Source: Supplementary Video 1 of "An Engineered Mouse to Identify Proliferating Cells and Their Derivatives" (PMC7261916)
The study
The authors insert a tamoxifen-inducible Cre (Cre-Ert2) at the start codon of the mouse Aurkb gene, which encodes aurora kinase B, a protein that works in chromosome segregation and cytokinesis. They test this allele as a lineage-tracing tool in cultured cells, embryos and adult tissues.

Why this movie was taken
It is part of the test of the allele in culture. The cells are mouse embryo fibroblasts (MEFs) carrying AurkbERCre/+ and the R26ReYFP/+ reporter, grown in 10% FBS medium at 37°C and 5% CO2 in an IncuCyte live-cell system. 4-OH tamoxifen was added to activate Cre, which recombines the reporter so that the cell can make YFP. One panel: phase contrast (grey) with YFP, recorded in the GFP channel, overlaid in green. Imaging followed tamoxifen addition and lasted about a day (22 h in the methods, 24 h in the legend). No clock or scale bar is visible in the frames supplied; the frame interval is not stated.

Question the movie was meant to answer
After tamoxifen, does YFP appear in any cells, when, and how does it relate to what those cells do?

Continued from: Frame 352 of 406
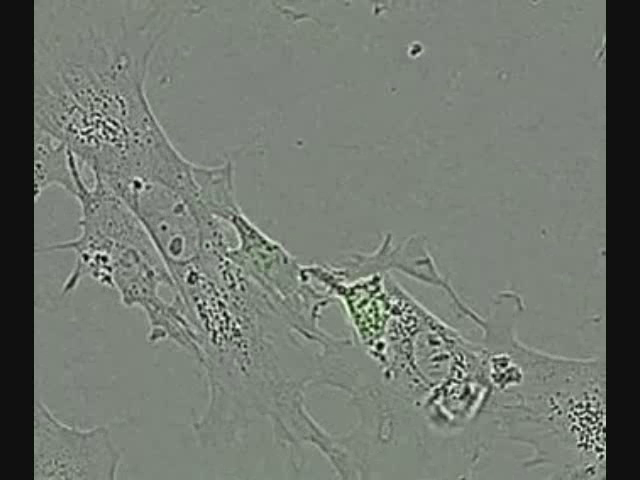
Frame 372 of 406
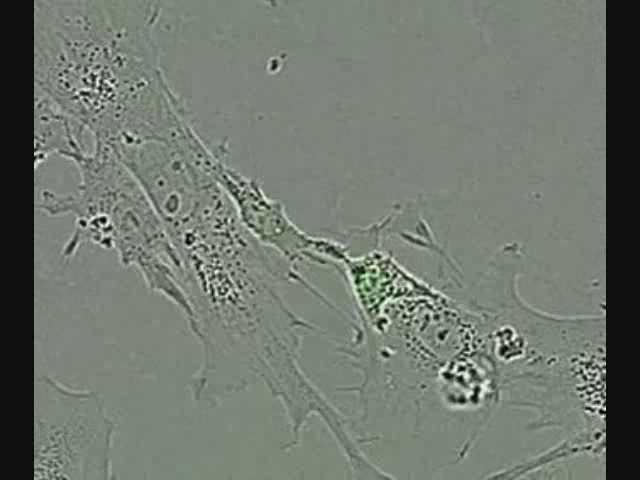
The two probable daughters of the central fibroblast are still linked, or have touched again, so I was too quick to see their connection loosening. After a pause, the half beside the large neighbour draws in from a flat patch to a granular spindle, and a beaded strand spans to its sister. In the next step, the strand becomes a smoother, tapered process. An intact cytokinetic bridge under traction would explain this, but two overlapping processes of separated cells could look the same.

The tethered half first narrows and brightens with a sharp halo, then re-spreads, sending a granule-lined arm along the adjoining fibroblast. YFP dims as it flattens, so thickness probably drives these swings. Both halves keep YFP about 20–22 h in, if playback is even, but neither shows a clear nucleus.

The large neighbour's lower sheet retracts into a tapered process with side spikes, probably at remaining adhesions. The adjoining fibroblast shows a compact nucleolus in an oval nucleus, confirming interphase. Both still lack comparable YFP.

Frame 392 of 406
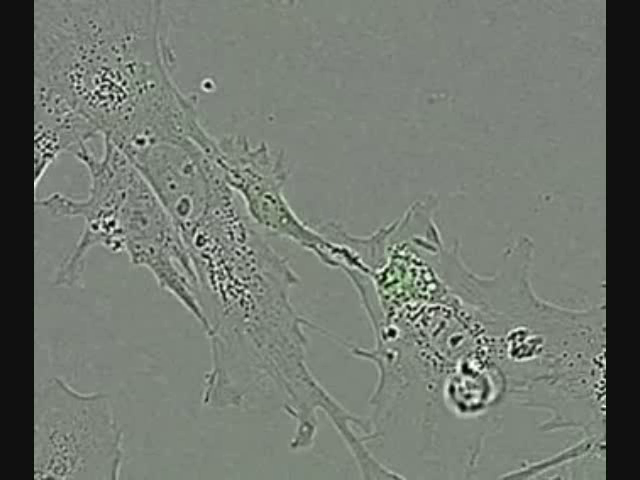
The two probable daughters of the central fibroblast are settling into separate shapes, and the half beside the large neighbour now gives the best sign of a re-formed nucleus. After a pause, it changes in one recorded step: a smooth oval with small dark spots, perhaps nucleoli, appears within the YFP-filled body, while a thin, spiky lamella spreads from its free flank. This strengthens the case for division over fragmentation. The tethered half draws in its arm along the adjoining fibroblast and becomes a compact, granular body whose halo fades; granules still hide any nucleus. A dark, twisted link persists between them, so abscission remains unproven.

Both halves keep YFP about 21–23 h in, if playback is even. It pales in the tethered half as the halo goes, again probably reflecting thinning. The adjoining fibroblast fills gaps between its spikes with thin sheet, so its front protrudes again. It and the large neighbour keep clear nucleoli and still lack comparable YFP. The rounded body regains a smooth outline, so its earlier raggedness was not a one-way breakdown and its state stays open.

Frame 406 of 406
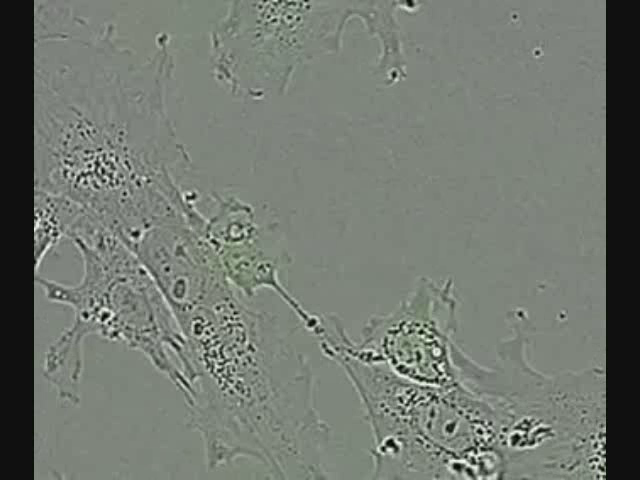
The two probable daughters of the central fibroblast end the movie as separate cell bodies joined by a thin strand, which fits late cytokinesis. In the tethered daughter, granules first ring a smooth, YFP-filled round zone, probably its re-formed nucleus. After a pause, granules cover that zone again as the cell becomes a compact oval, with YFP reaching a thin lamella. The daughter beside the large neighbour spreads, then contracts around a ringed body that could be a nucleus or a vacuole, so its nucleus is now less clear. Their link thins into a taut thread with one dark bead, possibly a midbody, where aurora kinase B acts in other cells; trapped granules could look the same, and abscission remains unproven.

Both cells still carry YFP about 22–24 h in. The two large neighbours kept interphase nucleoli and never showed comparable signal. Reporter expression therefore preceded one probable division and was inherited, supporting Cre activity in a cycling cell, though one lineage cannot establish selectivity. The rounded body becomes ragged again and is then partly cut off as the field shifts. It has not divided, and its fate is unresolved. The irregular cluster near it is the clump that has clung to the adjoining fibroblast since the start.

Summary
These fibroblasts make Cre-ERT2 from one Aurkb allele. 4-OH tamoxifen lets it enter the nucleus and excise the reporter's stop cassette, permanently enabling YFP. The movie holds 42 recorded images, evenly played and about 32–35 min apart if it spans 22–24 h; times below are movie times.

At first no cell shows convincing YFP, while all reshape through protrusion and retraction. The central fibroblast carries a faint, fluctuating haze with no upward trend until a step at 7–8 h (frame 133). From then on every image keeps YFP over its nucleus, and the summed signal about doubles by 13 h (frame 231), while the cell is spread and in interphase. It contracts at about 15–16 h (frames 262–272), when YFP brightens sharply, probably partly because the cell thickens. By about 16–17 h (frame 292) it is two similar lobes joined by a neck, probably cytokinesis, although no mitotic chromosomes are visible. Both halves re-spread, keeping YFP as it pales, probably with flattening. They end as separate bodies joined by a thin strand. The two large neighbours stay in interphase without comparable YFP. The rounded body changes shape repeatedly without dividing, and whether it is dying or just poorly attached stays open.

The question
Partly answered. YFP does appear: sustained in the central cell from 7–8 h (frame 133; clear by 163), and in a second cell seen in only one recorded image (frames 243–252). The movie's legend puts the gradual turn-on at 16 h after tamoxifen. On a 24 h clock starting at tamoxifen, that matches the sharp brightening at contraction rather than the first weak signal; if imaging began later, the two could differ less. In the central cell the weak signal precedes rounding by about 7 h and the furrow by about 9 h, and both probable daughters carry it in nearly equal amounts soon after the furrow (frames 301–310). The large neighbours neither divide nor show comparable YFP. This fits Cre activity in a cycling cell and inheritance of the mark. However, there is only one followed lineage, the second cell's history is hidden, no untreated control is shown, and visible YFP lags recombination by an unknown time. The central cell was already slightly above its neighbours in the first image, so autofluorescence or a little tamoxifen-independent leak cannot be excluded for the early haze.

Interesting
Cre may act before G2. Weak YFP was sustained for 7–9 h before the probable division, and recombination must have come earlier still. AURKB is among the G2/M genes repressed through the DREAM–CHR pathway (PMC4705690), and G2 usually lasts only a few hours in cultured mammalian cells, so low Aurkb expression in S phase, or Cre left from a previous cycle, may suffice. Low to moderate confidence, since the early signal is weak; a FUCCI reporter with timed tamoxifen pulses and a no-tamoxifen control would test it.

The daughters are still, or again, joined 6–7 h after the furrow, although the link looked broken for one recorded image (frames 352–362). The final strand has a possible midbody. Median abscission took about an hour in another cultured line, judging from an 11 min delay reported as 19% (PMC8437436), so abscission may be slow here. Aurora kinase B regulates abscission, and one allele is disrupted, but overlapping processes could look the same. Low confidence; image tubulin and a midbody marker in Aurkb+/+ and heterozygous cells.

One daughter re-spreads along the mother's remaining rear stalk (frames 312–322). In other cells, retraction fibres guide daughters back into the mother's footprint (PMC7614879), and a thick interphase stalk may do the same here. Re-spreading is fairly certain, guidance is not. Image paxillin or active integrin, and cut the stalk by laser.

